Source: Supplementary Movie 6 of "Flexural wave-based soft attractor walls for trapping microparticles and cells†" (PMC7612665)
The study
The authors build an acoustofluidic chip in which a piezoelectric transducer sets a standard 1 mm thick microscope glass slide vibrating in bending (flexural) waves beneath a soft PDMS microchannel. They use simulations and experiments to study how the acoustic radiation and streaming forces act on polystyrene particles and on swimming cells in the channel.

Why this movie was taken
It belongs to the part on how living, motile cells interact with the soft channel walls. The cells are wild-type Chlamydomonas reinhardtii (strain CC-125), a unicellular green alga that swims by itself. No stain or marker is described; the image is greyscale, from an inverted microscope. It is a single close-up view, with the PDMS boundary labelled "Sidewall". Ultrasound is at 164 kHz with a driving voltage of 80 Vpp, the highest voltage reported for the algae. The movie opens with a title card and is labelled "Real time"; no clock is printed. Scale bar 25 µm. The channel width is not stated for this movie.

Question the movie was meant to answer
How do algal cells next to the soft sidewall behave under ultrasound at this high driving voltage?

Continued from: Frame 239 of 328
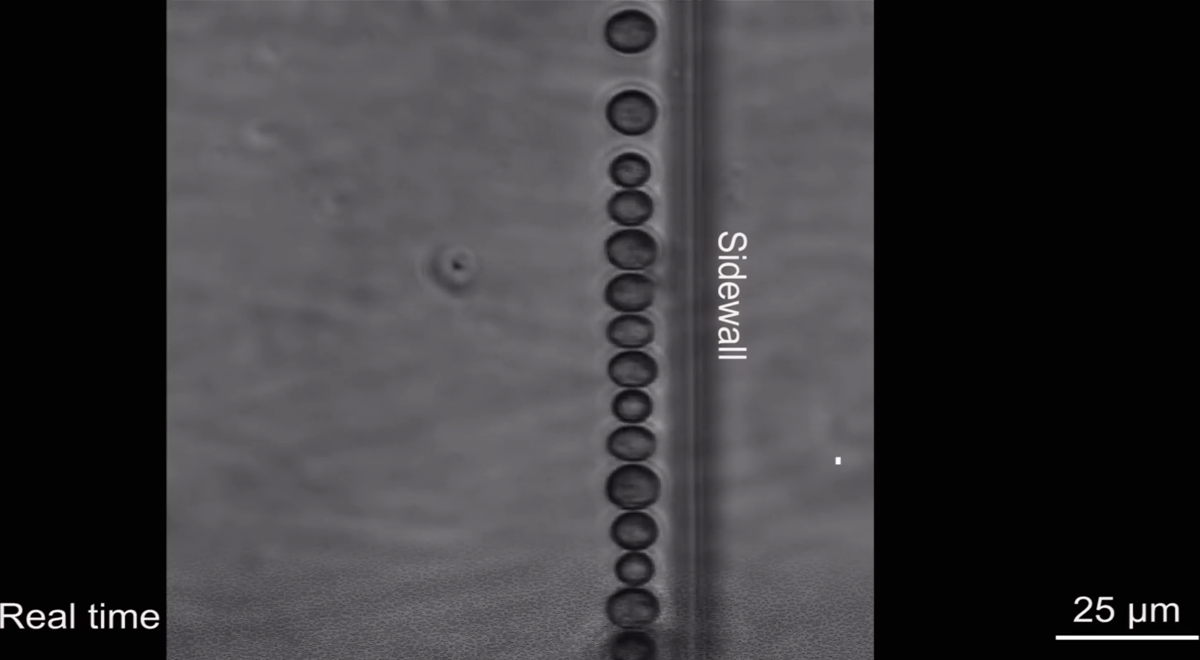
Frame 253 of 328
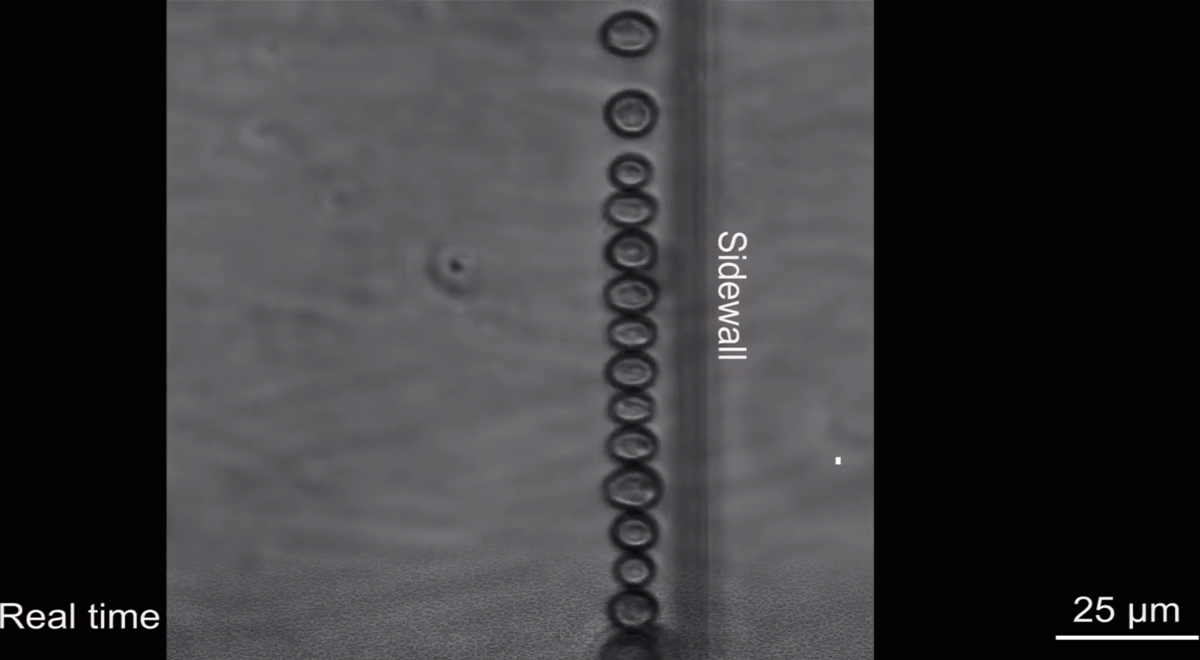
The trapped algae keep tumbling out of step, but the row has almost stopped sliding. The small first cell of the close-packed file lengthens toward the wall as the eighth narrows; later it narrows, then lengthens again just as the seventh narrows. Opposite changes in the same step mean each cell is still turning individually, as streaming shear would produce.

The file, including the cells beyond the gap, shifts less than 0.5 µm, after about 2 µm in the previous, similar interval. Turning and travel are therefore separable: the torque persists while the drift along the wall comes and goes, so that drift is probably a weaker, unsteady force or flow.

At the end, every cell gains a bright centre inside a dark rim as the wall also changes appearance. This is refocusing, and such uniform centres may be the cells acting as small lenses, so my earlier chloroplast and pyrenoid reading is less secure. Outlines stay unbroken, and no cell escapes.

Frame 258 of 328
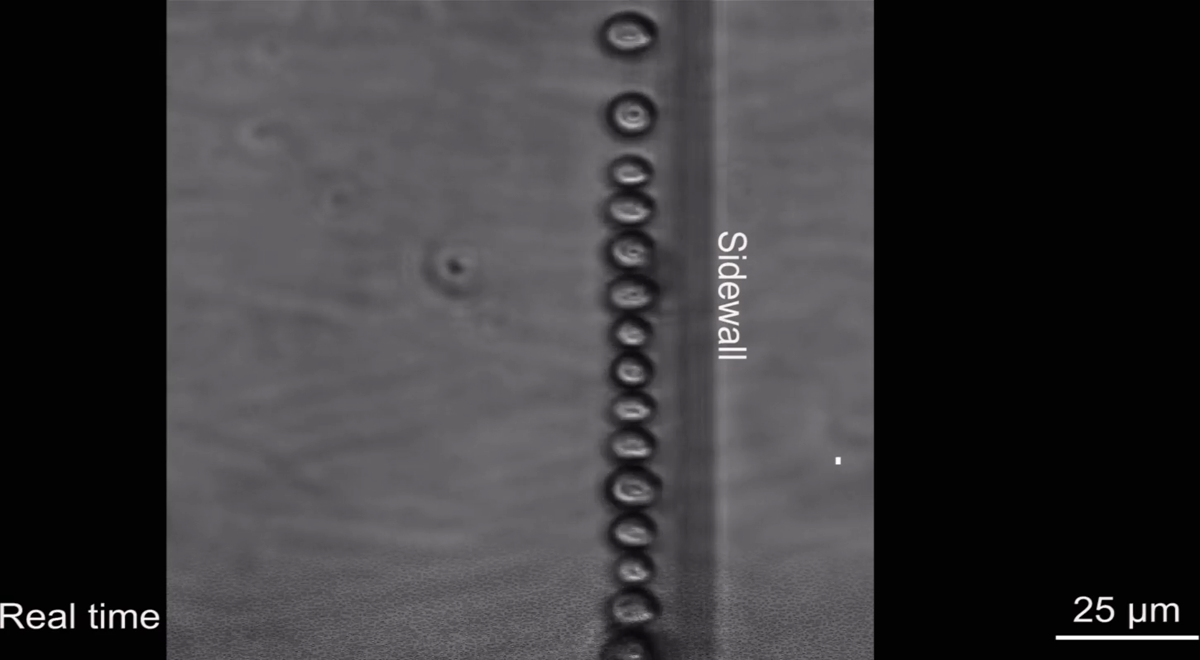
The trapped algae keep tumbling in place, and two cells again appear to turn at different speeds, not just at different phases. The fifth and seventh cells below the gap both narrow together at first; by the final step the fifth narrows while the seventh lengthens toward the wall. Equal steady rotation should have kept them roughly matched, so the cells are probably neither geared together by contact nor locked by the flow between them. Shear torque on cells of different size, shape or height could give unequal rates; flagellar beating could add to the difference, but remains unresolved. Outlines can flip in a single frame, so absolute rates still cannot be read.

The row barely moves along the wall and keeps its order, again showing that turning does not need travel. The bright streaks and the dark patch returning beside the row come with refocusing. The largest cell's lumpy outline becomes more compact, as it has before while turning over, which further weakens any case for swelling.

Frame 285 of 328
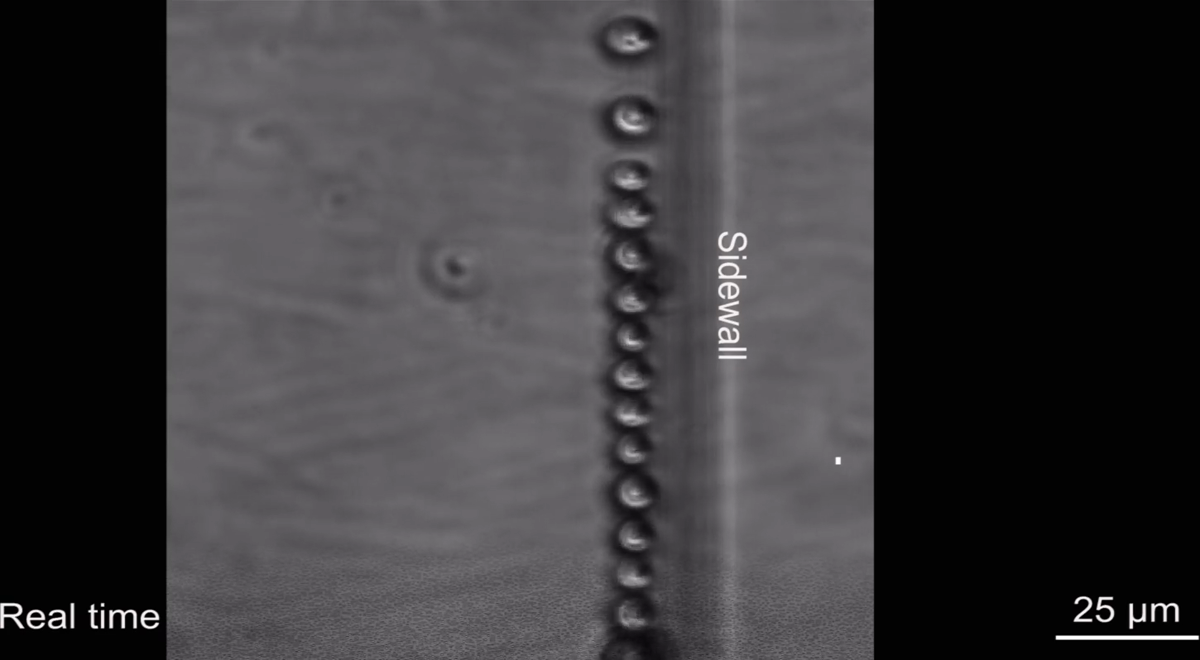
The trapped algae keep tumbling individually, and still none breaks out of the line. At first, in unchanged focus, the second cell below the gap narrows while the sixth lengthens toward the wall; in the last step, the fifth narrows as the sixth lengthens again. Immediate neighbours therefore still do not turn as a linked pair, as expected if near-wall streaming shear acts on each body separately, though unresolved flagella could contribute.

The largest cell is lumpy and broad, then compact, in a steady beat: by the end of the interval it is compact at every third frame. Such a regular return is an irregular cell turning over at a constant speed, and it argues against swelling or wall rupture. The isolated cell above the gap also repeats about every third frame, so a touching neighbour is not needed to keep the beat.

The whole file moves just under 1 µm along the wall, returns and moves forward again, with order kept. The faint body in open fluid stays in place, so stage movement is unlikely, but some of these small reversals overlap focus changes and may be partly optical.

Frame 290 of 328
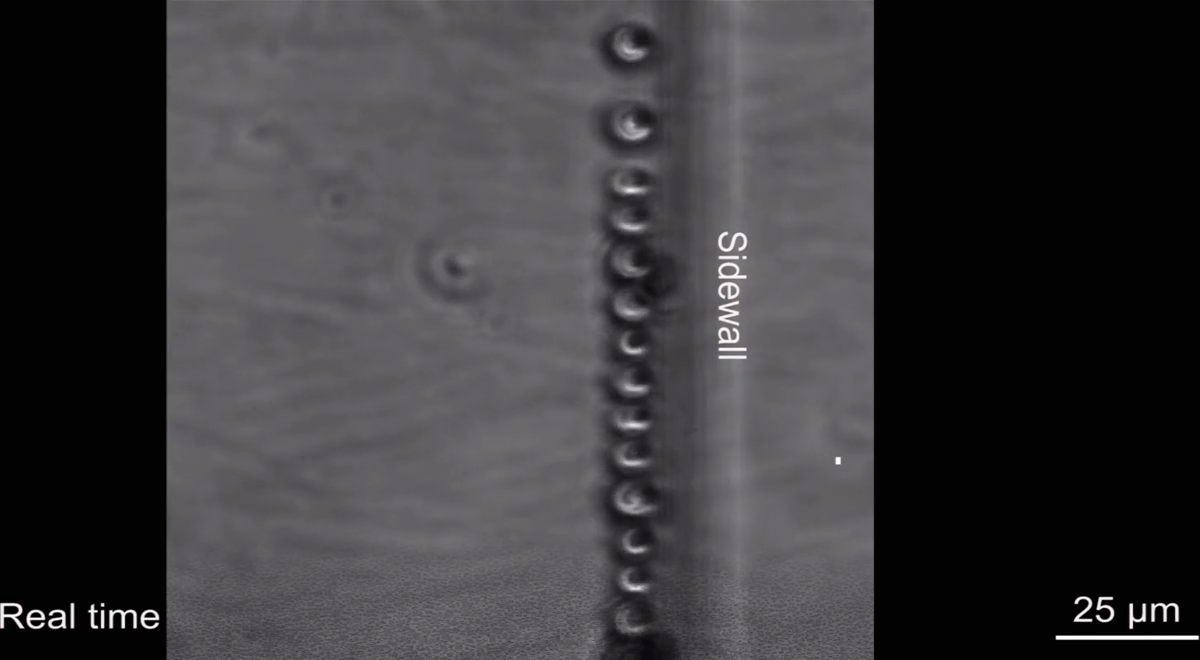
The trapped algae keep tumbling, and a cell with no touching neighbour does so too, so contact within the file is not needed to drive the turning. In nearly unchanged focus, the outermost cell beyond the gap, surrounded by clear fluid, narrows and then lengthens toward the wall again, while the largest cell in the packed file goes the opposite way, from broad to compact. This favours a torque acting on each body, probably from near-wall streaming shear, although unresolved flagella could still contribute.

The largest cell broadens and becomes compact repeatedly within these few frames, mostly before the focus changes. That strengthens the reading of an irregular cell turning over and argues against swelling.

The whole row creeps about 1.3 µm along the wall, away from the gap, with order and wall distance kept. It begins before the final refocus, which turns the cell interiors into bright crescents, and the faint body in open fluid does not share it, so slow streaming is likelier than stage movement. No cell escapes.

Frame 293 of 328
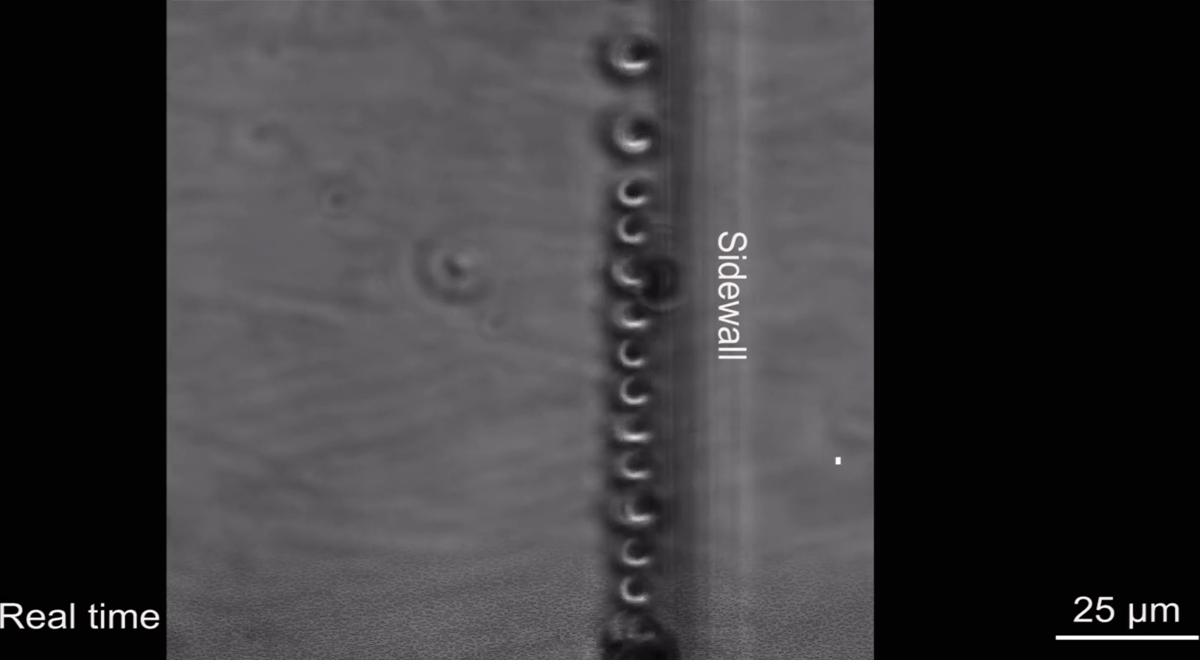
The algae keep tumbling out of step while the whole row is carried along the wall, so the sound field still fixes their distance from the PDMS without anchoring them along it. With focus nearly steady, the fifth cell below the gap lengthens toward the wall as the seventh narrows; both reverse in the next step. The tenth had lengthened and narrowed again earlier. Individual torque from near-wall streaming shear remains the best explanation, though unresolved flagella could contribute.

The file moves about 2 µm farther away from the gap, roughly two-thirds of that in the final step, keeping its order and spacing. The faint body in open fluid stays level as the cells pass, favouring uneven streaming or a weak force gradient over stage movement.

The dark patch beside the row now looks like a rounded, roughly cell-sized body and largely fails to share the slide. It is probably at another depth, outside this trap; whether it is an alga is unclear. No cell escapes.

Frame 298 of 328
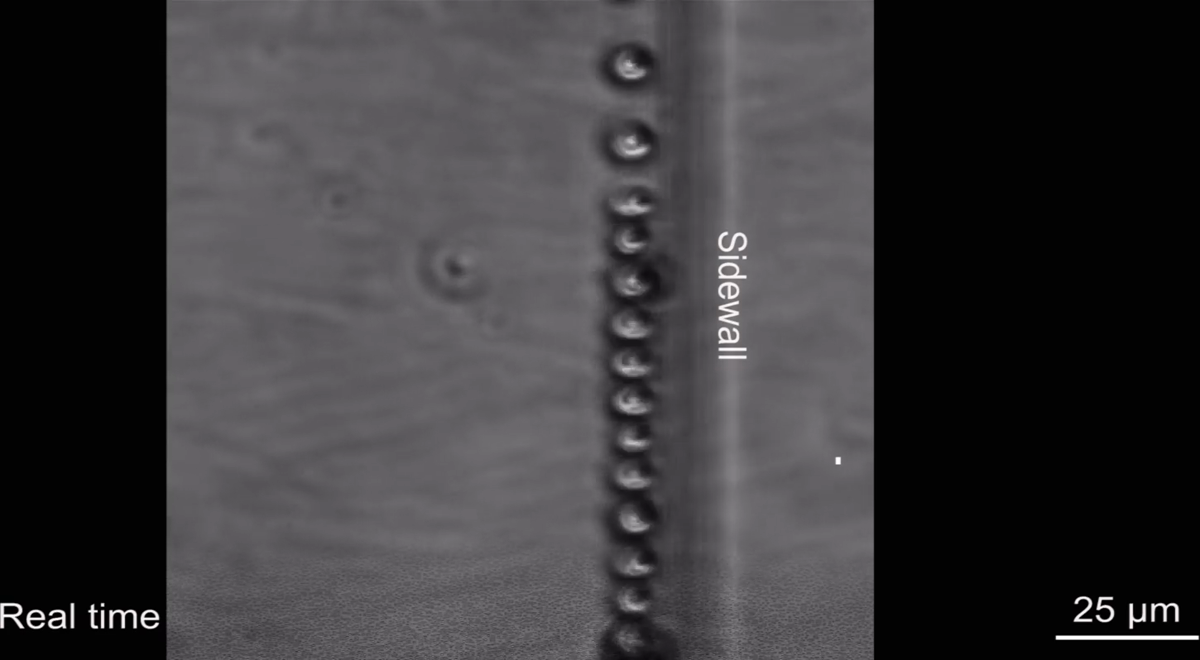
The algae go on tumbling one by one while the row is carried steadily along the wall, and moments when neighbours match do not last. In nearly unchanged focus, the fifth and sixth cells below the gap lengthen toward the wall together just as the seventh and eighth narrow, and all four reverse in the next step. One step later the eighth narrows while the seventh stays elongated. Such brief matches are therefore probably chance or aliasing rather than coupling, and separate torques from near-wall streaming shear still fit best. Flagella remain unresolved.

The whole file moves a little over 1 µm farther away from the gap and then stops, keeping its order, spacing and wall distance. Almost all of this precedes the final refocus that brings out textured interiors. The faint body in open fluid stays in place as the cells pass, so slow streaming or a weak force gradient is likelier than stage movement. No cell escapes.

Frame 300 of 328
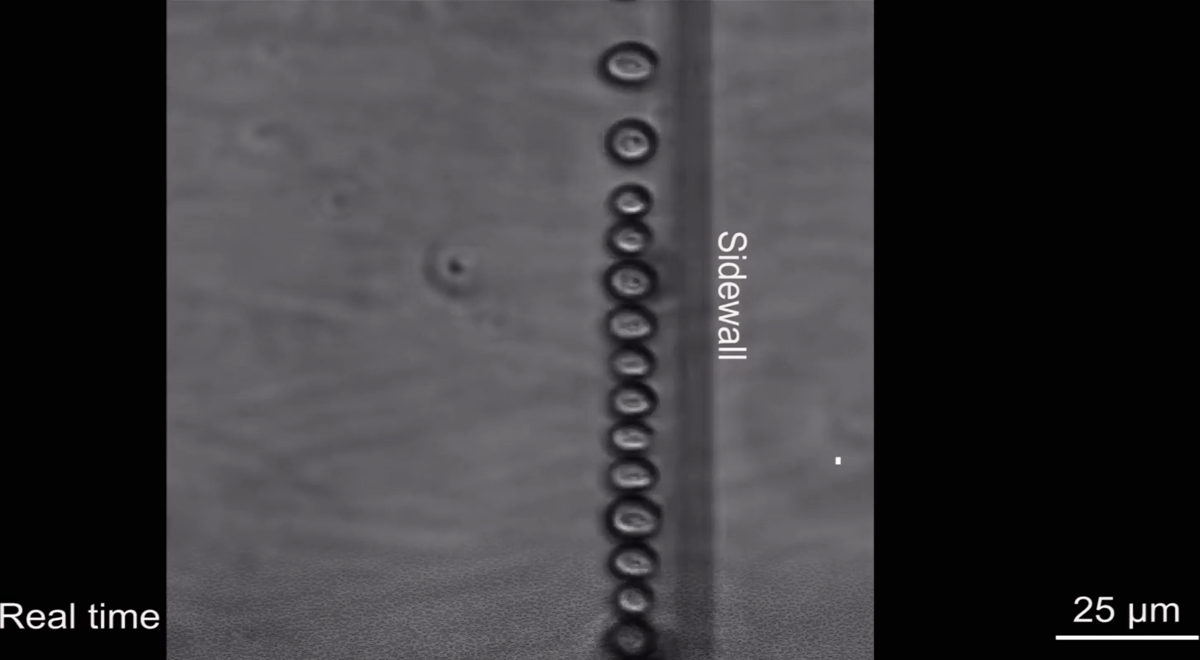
The algae keep tumbling individually although the row has now stopped travelling along the wall, so the torque again outlasts the drift. The second cell below the gap lengthens toward the wall as the first and fifth narrow, then narrows as the fifth lengthens. The isolated outermost cell beyond the gap also goes from nearly round to elongated, without a touching neighbour to turn it. Focus sharpens throughout, but opposite changes in neighbours cannot come from focus alone. Near-wall streaming shear still fits best, with a flagellar contribution unresolved.

Cell centres barely move after the slide of just over 1 µm just before, so the drive along the row is probably weak and intermittent, while the trap across the channel persists. The wall edge looks closer only because focus changed; the cells have not approached it. In sharp focus their outlines are unbroken, with no sign of rupture, although viability cannot be judged. No cell escapes.

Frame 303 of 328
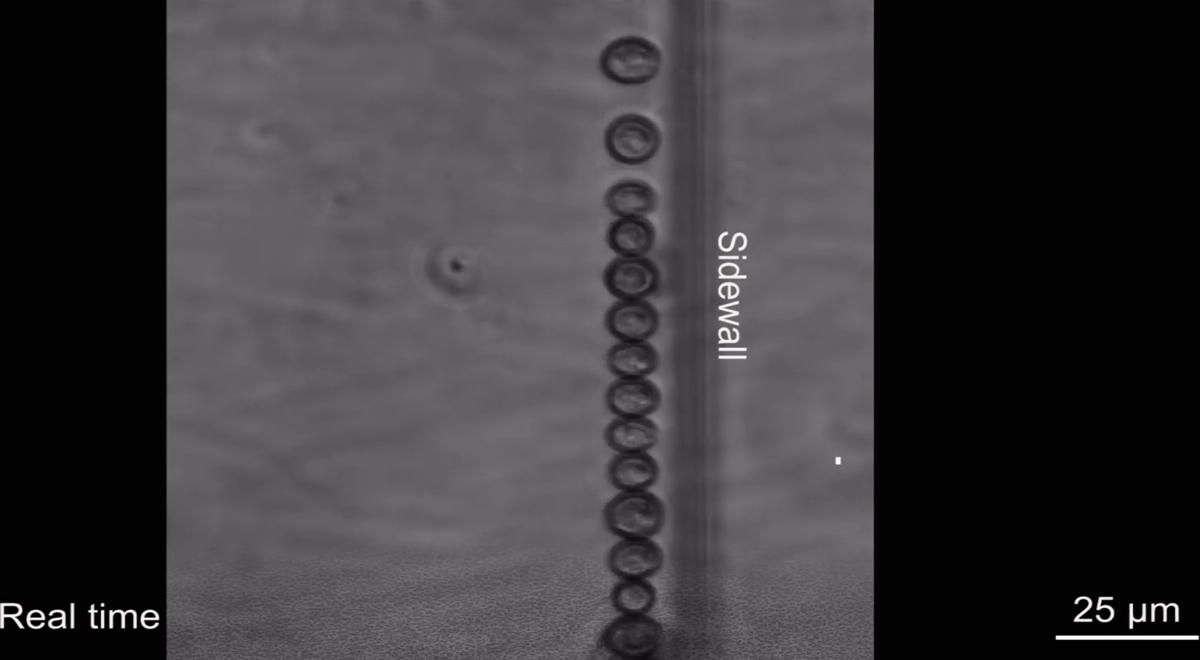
The algae keep tumbling individually, and the row now creeps a little the opposite way along the wall, toward the gap. The eighth cell below the gap lengthens toward the wall as the fifth narrows, and in the next step both reverse, with the sixth lengthening alongside the fifth. A focus change runs through these steps, but it could not lengthen one cell and shorten another at once, so separate torques, probably from near-wall streaming shear, still fit best. Flagella remain unresolved.

The whole file, including the cells beyond the gap, shifts about 0.6 µm, with order and wall distance kept. After the earlier slides away from the gap, this small reversal fits weak, unsteady flow along a loosely held direction. The faint body in open fluid keeps its place, so stage movement is unlikely, though part of so small a shift could come from the refocus.

Cell interiors darken and outlines thin as focus moves, and the largest cell again looks broad and lumpy, as it has before while turning; swelling is not indicated. No cell escapes.

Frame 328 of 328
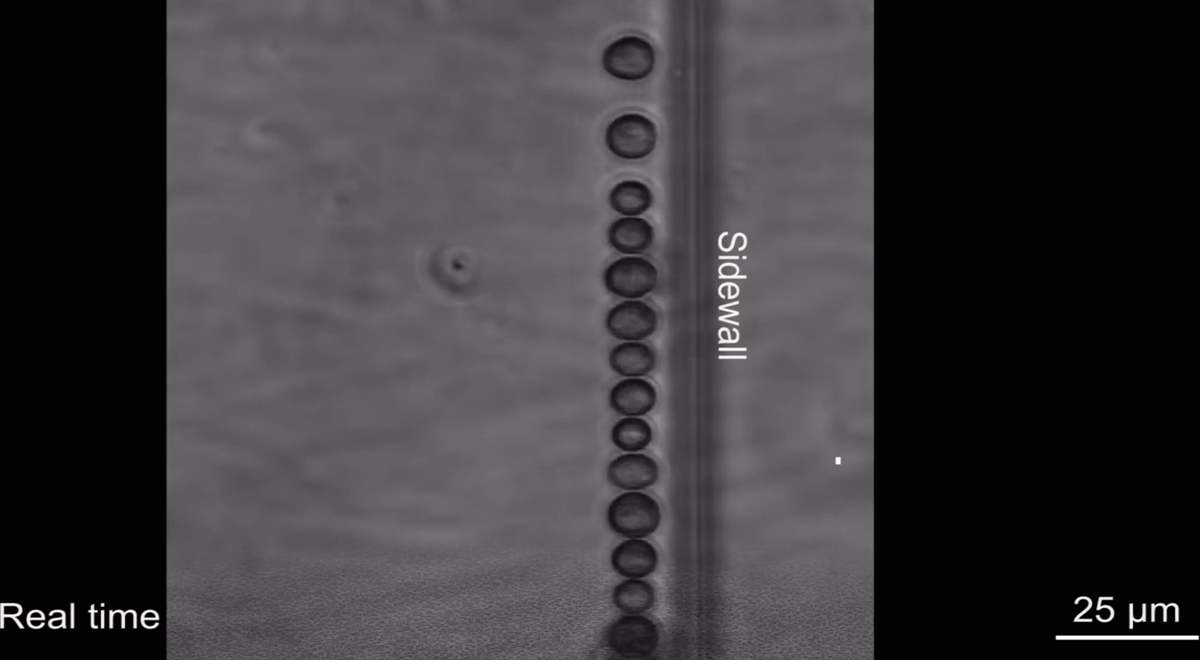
The algae keep tumbling to the end, and none leaves the line. The fifth and sixth cells below the gap beat together for a while: both regain their appearance about every third frame and narrow in the same frames, then drift apart before the final refocus. Other cells repeat at other intervals, the largest about every five frames. The turning is therefore steady within each cell, mostly unsynchronised between cells, and occasionally matched between neighbours. Similar size and shape in similar streaming shear could give that match; coupling through the fluid between them is possible too.

The whole file, including the cells beyond the gap, creeps nearly 2 µm toward the gap and then comes about 1.4 µm back, keeping order and wall distance. A mark on the wall stays level throughout, so the cells move past the PDMS, loosely held along it. Darker interiors and bright rims reflect focus, not pigment change or damage.

Overall, the sound field probably holds these swimmers at a fixed distance from the soft wall while turning each one. Without resolved flagella or a view with the sound off, the movie cannot show whether they still beat, are viable, or would swim away on release.

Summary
*Chlamydomonas* normally swims by beating two flagella, but here an external trap dominates. From the first view of cells (frame 150) to the end (328), about sixteen algae sit in near-contact single file a few micrometres off the soft wall, and none is seen to leave. Radiation force, perhaps balanced by near-wall streaming, probably holds them.

Within the line each cell tumbles: outlines switch between narrow and elongated toward the wall, while their length along the row hardly changes. The turning axis therefore probably lies along the row, consistent with streaming shear. Opposite changes in neighbours (193, 298–300, 303) exclude a focus artefact. In stretches of steady focus many cells regain the same appearance at regular intervals, about every three to six frames, so the turning is steady and not erratic.

Along the wall the hold is loose. The file moves about 10 µm overall, in bouts (160–165, 210–239, 285–297), with pauses (253, 300) and returns (173–182, 303–322), always keeping its order. A mark on the wall and a stationary body in the channel stay level within about 0.4 µm, so this is motion past the PDMS, not stage movement. Weak, unsteady streaming or a force gradient probably carries the row. Tumbling continues through the pauses, so it does not depend on travel.

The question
At 80 Vpp the algae beside the sidewall stay lined up at a nearly fixed distance from it and rotate in place, mostly each at its own phase and speed. The movie answers this partly. Confinement is clear throughout frames 150–328; individual rotation is best supported at 193, 219–236, 273–289 and 303–322, where neighbours change oppositely or cells repeat regularly.

True rotation rate and direction are not readable, because outlines can reverse within one frame and whole turns may be missed; the intervals seen are upper limits on the turning period. Nor is the cause settled: streaming shear is an inference, because no flow is visualised and flagella are unresolved. This movie has no view before ultrasound, after switch-off or at lower voltage, so it cannot show how the line formed or that high voltage is required. The study's companion recordings at 164 kHz do show algae swimming freely without sound and leaving the walls when it stops, but not at this voltage.

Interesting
First, small and large cells (roughly 7–10 µm) have nearly the same centre line, within about 0.4 µm. The trap may position cell centres rather than press surfaces against PDMS, so cells at different growth stages could be held alike. I am fairly confident of the alignment, less of its cause. Test with size-sorted or synchronised cultures and matching beads.

Second, cells turn at different speeds: over 219–236 one repeats every three frames while others need about six, a difference that aliasing cannot create from equal speeds. Yet two neighbours stayed in step over 305–317 before separating. Cell shape, height, coupling through the fluid or residual flagellar beating could set the rate. Swimming cells roll at only 1–2 Hz and about their long axis (PMC7617974), so that roll alone is an unlikely source. High-speed imaging of wild-type, paralysed and flagella-less mutants would separate these.

Third, outlines stay unbroken, yet no cell escapes. Cells may be overpowered swimmers, or may have stopped beating or shed their flagella, as *Chlamydomonas* can under stress. Release in the companion recordings makes overpowered swimmers plausible, but cannot settle it at 80 Vpp. Switch off the sound, track swimming recovery, and combine a viability dye with flagellar staining.

